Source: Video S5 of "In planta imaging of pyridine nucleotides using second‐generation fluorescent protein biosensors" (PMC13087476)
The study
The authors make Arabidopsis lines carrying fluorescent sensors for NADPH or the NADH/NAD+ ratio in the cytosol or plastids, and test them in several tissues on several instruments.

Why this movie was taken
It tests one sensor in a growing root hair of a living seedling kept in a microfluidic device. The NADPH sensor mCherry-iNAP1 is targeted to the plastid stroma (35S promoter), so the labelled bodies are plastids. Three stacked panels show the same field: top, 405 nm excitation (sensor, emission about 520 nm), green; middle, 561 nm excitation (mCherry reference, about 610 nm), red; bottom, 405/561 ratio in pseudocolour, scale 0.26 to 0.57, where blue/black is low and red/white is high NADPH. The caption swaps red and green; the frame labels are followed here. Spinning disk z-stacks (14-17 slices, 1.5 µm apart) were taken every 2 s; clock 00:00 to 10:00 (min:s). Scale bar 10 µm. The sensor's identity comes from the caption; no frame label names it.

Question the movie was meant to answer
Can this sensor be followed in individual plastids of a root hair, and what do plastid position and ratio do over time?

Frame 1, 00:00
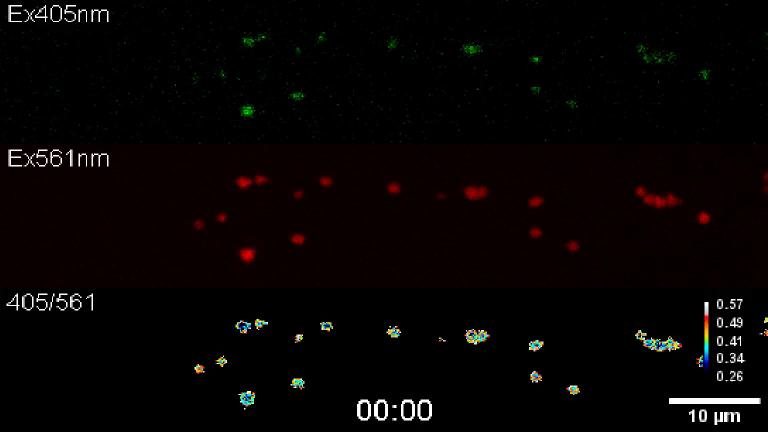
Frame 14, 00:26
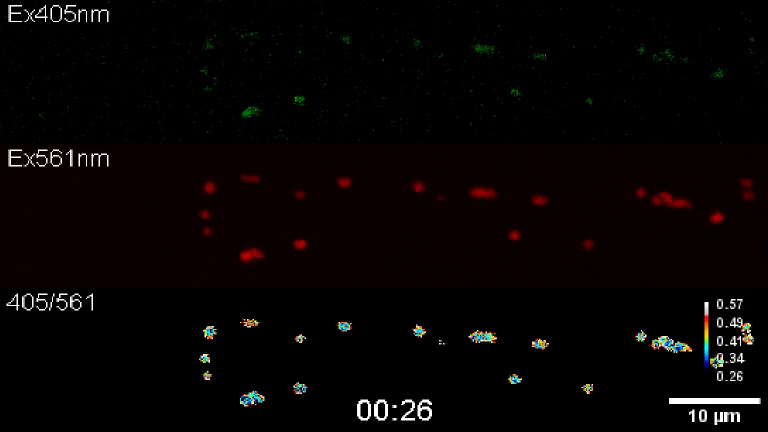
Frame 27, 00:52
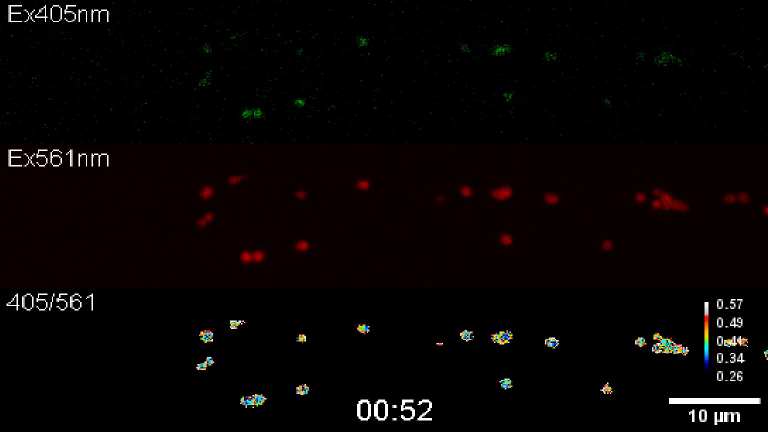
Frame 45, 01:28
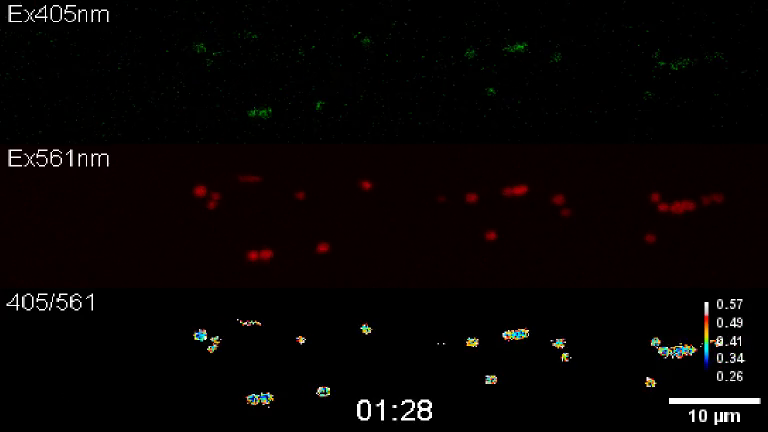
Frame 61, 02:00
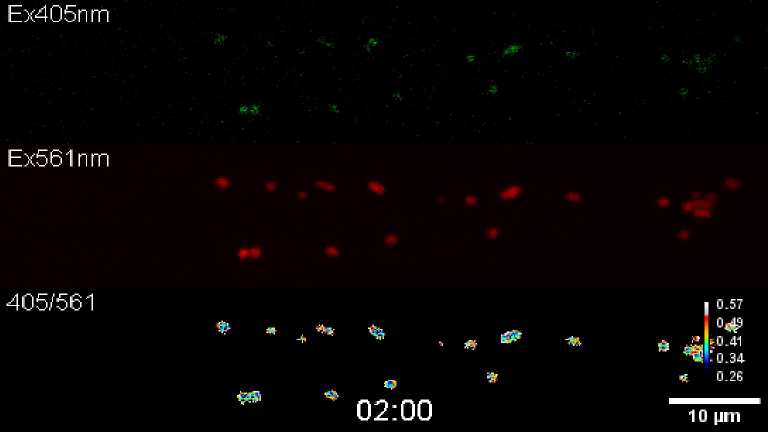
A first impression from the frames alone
One dim plastid stays anchored for almost seven minutes while neighbours pass it in both directions. Seen: across the contact sheets a small, dim plastid keeps nearly the same place, within about 1 µm by eye, from 00:00 to about 06:50. Bright plastids, tandem pairs and single runners pass or overlap it. A second, even fainter body holds one site from 00:00 to about 02:34. The notes mention parked neighbours one at a time but do not identify a long-lived immobile class. Inference: intermittent motor engagement should give every plastid a turn to move, so such a long pause in low-mCherry bodies suggests a distinct state. They could be tethered to the cortex, ER or plasma membrane, lack motor adaptors, or lie in a still layer of cytoplasm at another depth. Identity through overlaps is assumed.

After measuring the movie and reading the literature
Small plastid stays parked eight minutes, then leaves
In one root hair where most plastids keep shifting, one small dim plastid stayed within about a micrometre of one spot for over eight minutes while others passed, then was gone from that spot; in two other root hairs both dim and bright plastids also parked for minutes, so this one case does not show a special immobile class.

Plastids in root hairs travel along actin in runs broken by pauses. The first reader saw one small dim plastid that seemed not to take part and proposed a distinct, long-lived immobile class. The cause cannot be tested here: no actin, ER or membrane marker is present, the view is flattened, and no perturbation was done.

The plastid is real and parked for longer than claimed. It is found in 244 of the first 250 frames; 226 positions lie within 0.5 µm of its median and none beyond 0.8 µm. It was lost for at most four frames while brighter bodies crossed it, and reappeared with unchanged brightness. It stayed 8 min 22 s, not 6 min 50 s, and was then gone from its site after a bright plastid had arrived; a small body lies about 4 µm away, identity inferred. Whether the arrival freed it is untested. The second faint body held to at least 03:08 before being buried.

Within this hair these two bodies are outliers: 9 of their 11 windows of about 50 s stayed under 0.5 µm, against 1 of 154 for others. They are small and sharp rather than blurred.

The class interpretation is not supported. On the same 1 µm measure, 8 stays in the two sister root hairs are longer than this plastid's 260 s, and 4 of the 8 are near or above median brightness. In this hair dim or small bodies also move several micrometres in 50 s, and brightness does not predict mobility per track (p 0.07).

Several measurements point the other way. The sister hairs are calmer overall (62% and 77% of windows under 1 µm, 13% here), and no bright body here parked beyond 126 s. Smaller bodies moved less in both sisters (p 0.002 and 0.035), the three longest stays in the iNAP4 hair are dim, and that hair alone favours two mobility components, with static detections included. A soft dependence on size therefore stays open. A non-plastid body is unlikely but not excluded, since its displayed ratio is low.

The source reports wide variation in size, intensity and speed, but no dwell times; Figure 5G plots ratios. The nearest opened paper describes moving, wiggling and immobile mitochondria in the same cell type (PMC2694364). What is left is one long duration for one plastid: a clear case of a known kind.

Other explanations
1. A distinct immobile class of small or dim plastids (about 12%). For: both outliers here are small and dim; the sibling size trends; dim-half windows in the siblings are more often <1 µm (0.73 against 0.50; 0.91 against 0.62). Against: 4 of 8 longest sibling stays at brightness >=0.94; mobile dim and small bodies here; P1 leaving; brightness trends fade without the faintest bodies (peak>30: p 0.26, 0.32, 0.16). S6 prefers 2 components (BIC 589.7 against 659.6); near-static, very faint detections were included, so this is weak support and was not repeated without them.
2. A still layer of cytoplasm at another depth (about 10%). Untestable on the flattened image; P1 and P2 are sharp, not blurred.
3. Not a plastid: sensor aggregate or other compartment (about 8%). For: displayed 405/561 of P1 is 0.16-0.23 and of P2 0.06-0.07, against a 25th-95th centile of 0.26-0.53 in others. Against: 8-bit clipping of a faint 405 signal would do the same; this was not tested.
4. Different plastids taking turns at P1's site (<3%): against, gaps of at most 4 frames and matching brightness. For P2 after frame 95 it cannot be excluded.
5. Fixed pixel, text or splice (<1%): P1 drifts, shares slow motion with P2 (r 0.47 in x, 0.66 in y; consistent with slight whole-hair drift) and leaves.

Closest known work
Nearest opened: PMC2694364 (passages): mitochondria in Arabidopsis root hairs move, wiggle or are immobile, pause more at 5-30 µm from the tip (P1 lies about 14 µm behind the most apical plastids), and become immobile when the actin filament detaches. Same cell type and behaviour; differs in organelle, and the pause plotted in the passage read lasts seconds. Left as new: a duration of over 8 min for one root-hair plastid, n = 1.
PMC5498514 (opened, passages): plastids described as stationary or anchored at the nucleus while the nucleus moves; same organelle, different cell setting. PMC10726010 (opened; matches only in references; abstract): transient plastid-ER contacts, a candidate tether. PMC13680970 (opened, passages): engineered anchors reduce organelle movement in tobacco leaf cells. PMC3953408 (opened, no match): mitochondrial turnaround in root hairs. Ovečka 2010, cited by the source for root-hair plastids, did not come up in the searches and was not read; it may already describe parked plastids.

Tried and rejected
First tracking run used a wrong y offset and found nothing useful; redone. Window-level correlation looked strong in the siblings (p about 2e-6 and 2e-4); windows of one plastid are not independent and static faint bodies were included. Bootstrapped by track it stayed positive (95% 0.11-0.55 in S6, 0.01-0.59 in S4) but weakened once static and faint bodies were removed. Mixture models: one component in S5 and S4, two in S6, the latter with static detections included. The ratio of P1 is not interpreted because of possible 8-bit clipping. Ratios for S4 and S6 returned no value.

